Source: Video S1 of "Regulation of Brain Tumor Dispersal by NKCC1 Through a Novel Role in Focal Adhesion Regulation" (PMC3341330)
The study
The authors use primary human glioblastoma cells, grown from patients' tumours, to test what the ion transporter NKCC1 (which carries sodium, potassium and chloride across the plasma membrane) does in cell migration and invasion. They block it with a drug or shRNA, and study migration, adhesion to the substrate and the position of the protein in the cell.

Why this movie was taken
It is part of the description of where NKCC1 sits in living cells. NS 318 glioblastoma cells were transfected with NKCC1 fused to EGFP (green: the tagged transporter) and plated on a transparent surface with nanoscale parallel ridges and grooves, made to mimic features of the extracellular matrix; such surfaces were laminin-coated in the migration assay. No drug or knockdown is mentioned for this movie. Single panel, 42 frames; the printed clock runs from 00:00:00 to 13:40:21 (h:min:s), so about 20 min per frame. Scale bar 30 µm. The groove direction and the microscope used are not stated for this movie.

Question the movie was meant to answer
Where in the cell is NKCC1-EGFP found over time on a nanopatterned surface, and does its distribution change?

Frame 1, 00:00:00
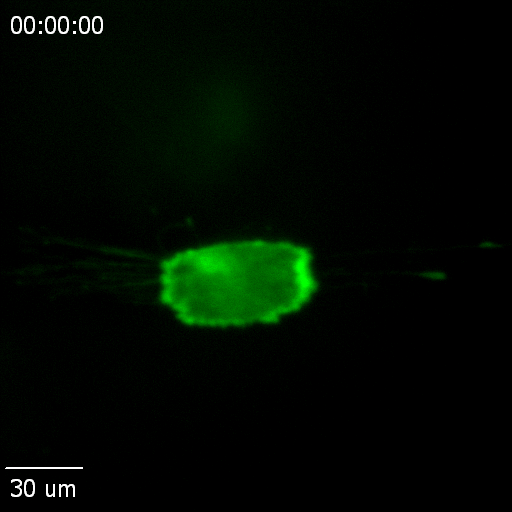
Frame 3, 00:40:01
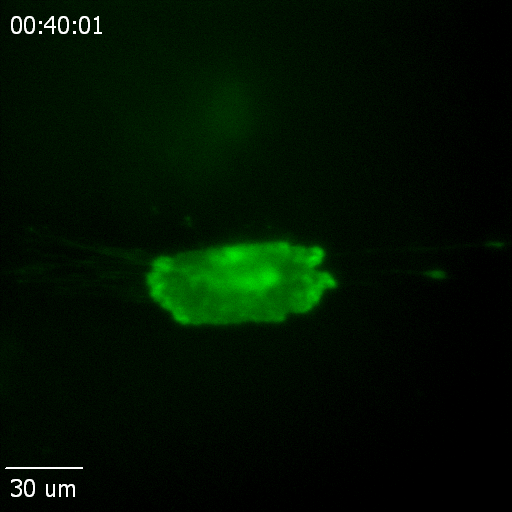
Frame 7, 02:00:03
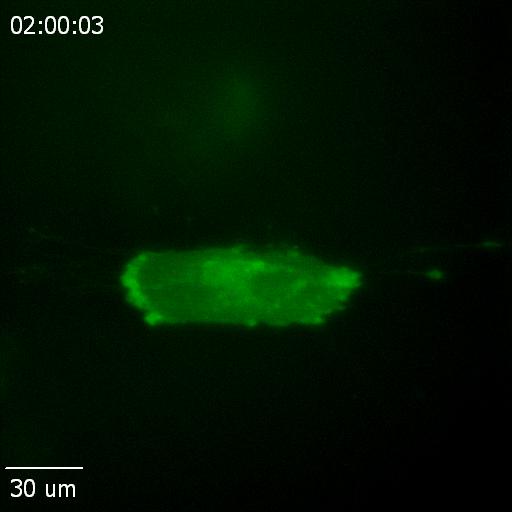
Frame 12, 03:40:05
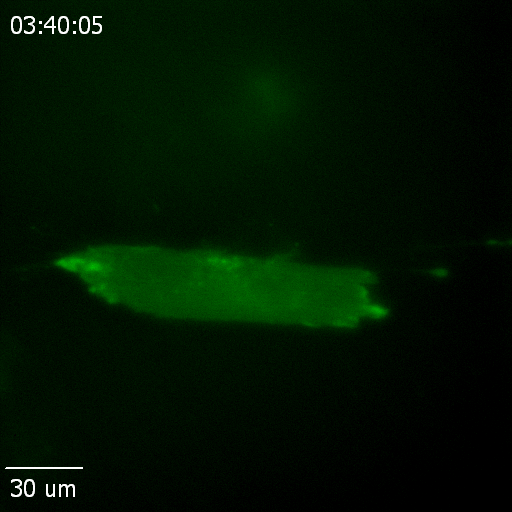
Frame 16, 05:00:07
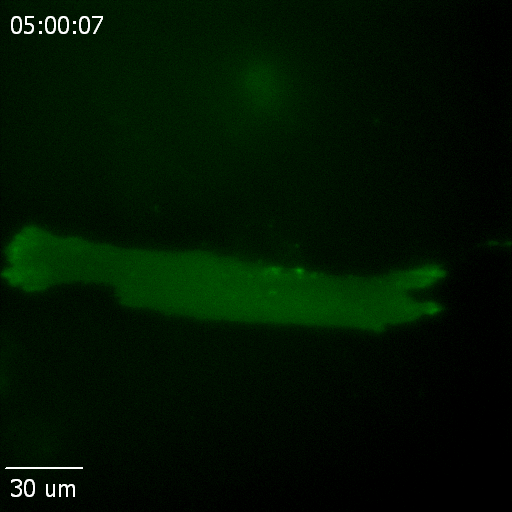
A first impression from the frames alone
The retreating rear re-pins close to the line where that edge stood seven hours earlier (adhesion footprint memory). Seen: the rear tips that fix from about 07:20 form a transverse row with an oblique lower corner. By eye this row lies within a few µm of the cell's edge at 00:00, including the slant of that corner. In between, the cell spread tens of µm beyond this line and then collapsed back. Fibres left farther out at 05:40-07:00 fade within about an hour or two, whereas the tips on the old line stay labelled to 13:40. Established: adhesions under sustained tension can mature and resist turnover, and cells deposit matrix and integrin-containing residues. Inference: adhesions or deposits made at the old edge stayed under the spread sheet and later set where the rear tore into strands. A substrate defect, a laminin patch or coincidence in one cell are the main alternatives. The notes say the tips are anchored but not why they lie on this line.

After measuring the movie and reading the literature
Cell's rear re-anchors near its earlier edge
In the one cell filmed, the retreating left side left a row of anchored membrane tips about 3-4 µm inside the line where that edge had stood seven hours earlier, but with a single event this cannot be told apart from coincidence.

This rests on one cell and one event. The tests that would show a cause (adhesion or matrix label, transmitted light, many cells) cannot be run on this movie, and the two predictions of adhesion memory that could be tested came out negative.

What is seen: a glioblastoma cell carrying NKCC1-EGFP begins compact, with fibres already trailing left. It spreads left out of the field, then collapses rightward. Between 06:40 and 07:20 the rear tears into groove-parallel threads and leaves a row of tips that stay put and labelled to the end. That row is a median 3 µm inside the 00:00 edge by half-maximum outlines, and farther from every later edge. It is a near match, not a retracing: with a lower outline threshold all 16 sampled rows lie inside the old edge and 4 are within 8 px. Drift is about 3 px, against an edge excursion of about 160 px.

What fails: the oblique corner, offered as supporting detail, is a lasting feature of the cell, since outlines from the first eight frames fit equally well once shifted. Rim spots match the tips in frame 1 but not frame 2. Outer fibres fade within about 40 minutes and the row keeps about two thirds of its signal, but a few outer dots also last.

If anchors had lasted beneath the sheet with label on them, they should show; none did in the frames before collapse, though an added copy at one tenth of tip brightness was detectable. If anchors form where an edge lingers, tips should sit where the edge spent longest; within the movie that was farther left. The first result excludes only a local pile-up of tagged transporter, not integrin or matrix; the second cannot count time before filming.

The body later slowed at a second place well inside the old outline, so one of two sustained stops lies near an earlier left edge. A chance landing this close is about one in eleven by my estimate, for an event chosen afterwards. I put coincidence at 55%, adhesion-age or footprint memory at 25%, a substrate feature at 15%.

The source paper's Fig 7B shows only the first four hours, and the passages read do not discuss this. The nearest opened paper shows integrin scaffolds reused on respreading (PMC10920918); path memory and mitotic footprints are also known. What would be new is only that a retraction stops at such a place. Deciding it needs many cells with membrane, paxillin and beta5 integrin labels, scored against shifted outlines.

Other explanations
(1) Coincidence with generic rear tearing: about 55%. For: n=1, post hoc, non-specific shape, brief anchors farther out at x about 75-150 in frames 19-22, second slowing at x 237-276. Against: the 3-4 µm closeness.
(2) Adhesion-age or footprint memory (old adhesions, integrin scaffold, deposited matrix): about 25%. For: position, and an abrupt rise in late label just inside the old outline. Against: no labelled precursor, edge dwell does not predict tips, no adhesion marker. Unlabelled components remain possible.
(3) Fixed substrate feature (groove defect, laminin patch): about 15%. It could explain the original edge as well as the later stop. No fluorescent mark was noticed on the line in the contrast-stretched views, but without transmitted light it is untested.
(4) Drift or display artefact: about 5%. Fixed dots move about 3 px at most in x; this cannot make the return.

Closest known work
Nearest: PMC10920918 (opened, passages). alphaVbeta5 integrin scaffolds in retraction fibres, or left from mitosis, recruit paxillin again when a cell respreads over them. Same: old adhesion sites reused by the same cell. Differs: integrin and paxillin imaged; respreading, not where a later retraction stops. Left as new: only the retraction-stop position, in 1 cell.
PMC8257581 (opened, passages): MDCK cells deposit fibronectin and laminin footprints and tend to reverse at the footprint edge. Differs: whole-cell paths, epithelial cells.
PMC7614879 (opened, passages): retraction fibres keep a memory of interphase shape and daughters refill the mother's footprint. Differs: mitosis.
PMC4167701 (opened, passages): filopodial shaft adhesions mature where the lamellipodium pauses. A possible mechanism; later rear pinning is not tested in the passages read.
PMC10431708 (abstract only): beta5-integrin-anchored fibroblast tracks act as spatial memory for cancer cells.

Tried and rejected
Slant as evidence: rejected; frames 1-8 fit equally well after a shift. Spot-by-spot match: frame 1 yes, frame 2 no. Labelled precursor: two apparent spots lie near the sheet's bright lower edge; the whole-map test is at null level in frames 15-20, with power shown by injection. In frames 11-14 the null is broader (95% 0.32), so a 10% copy would only just reach it. Edge dwell as predictor: came out against. Bright spot at (128,283) in frame 14 near a late dot: not steady. Drift: too small. First shape comparison (SD 12.5 µm): spoiled by one failed row, corrected in checks. Low-threshold outline: weakens the match to 4 of 16 rows within 8 px, kept in the report. S3 kymographs: tips unresolved.

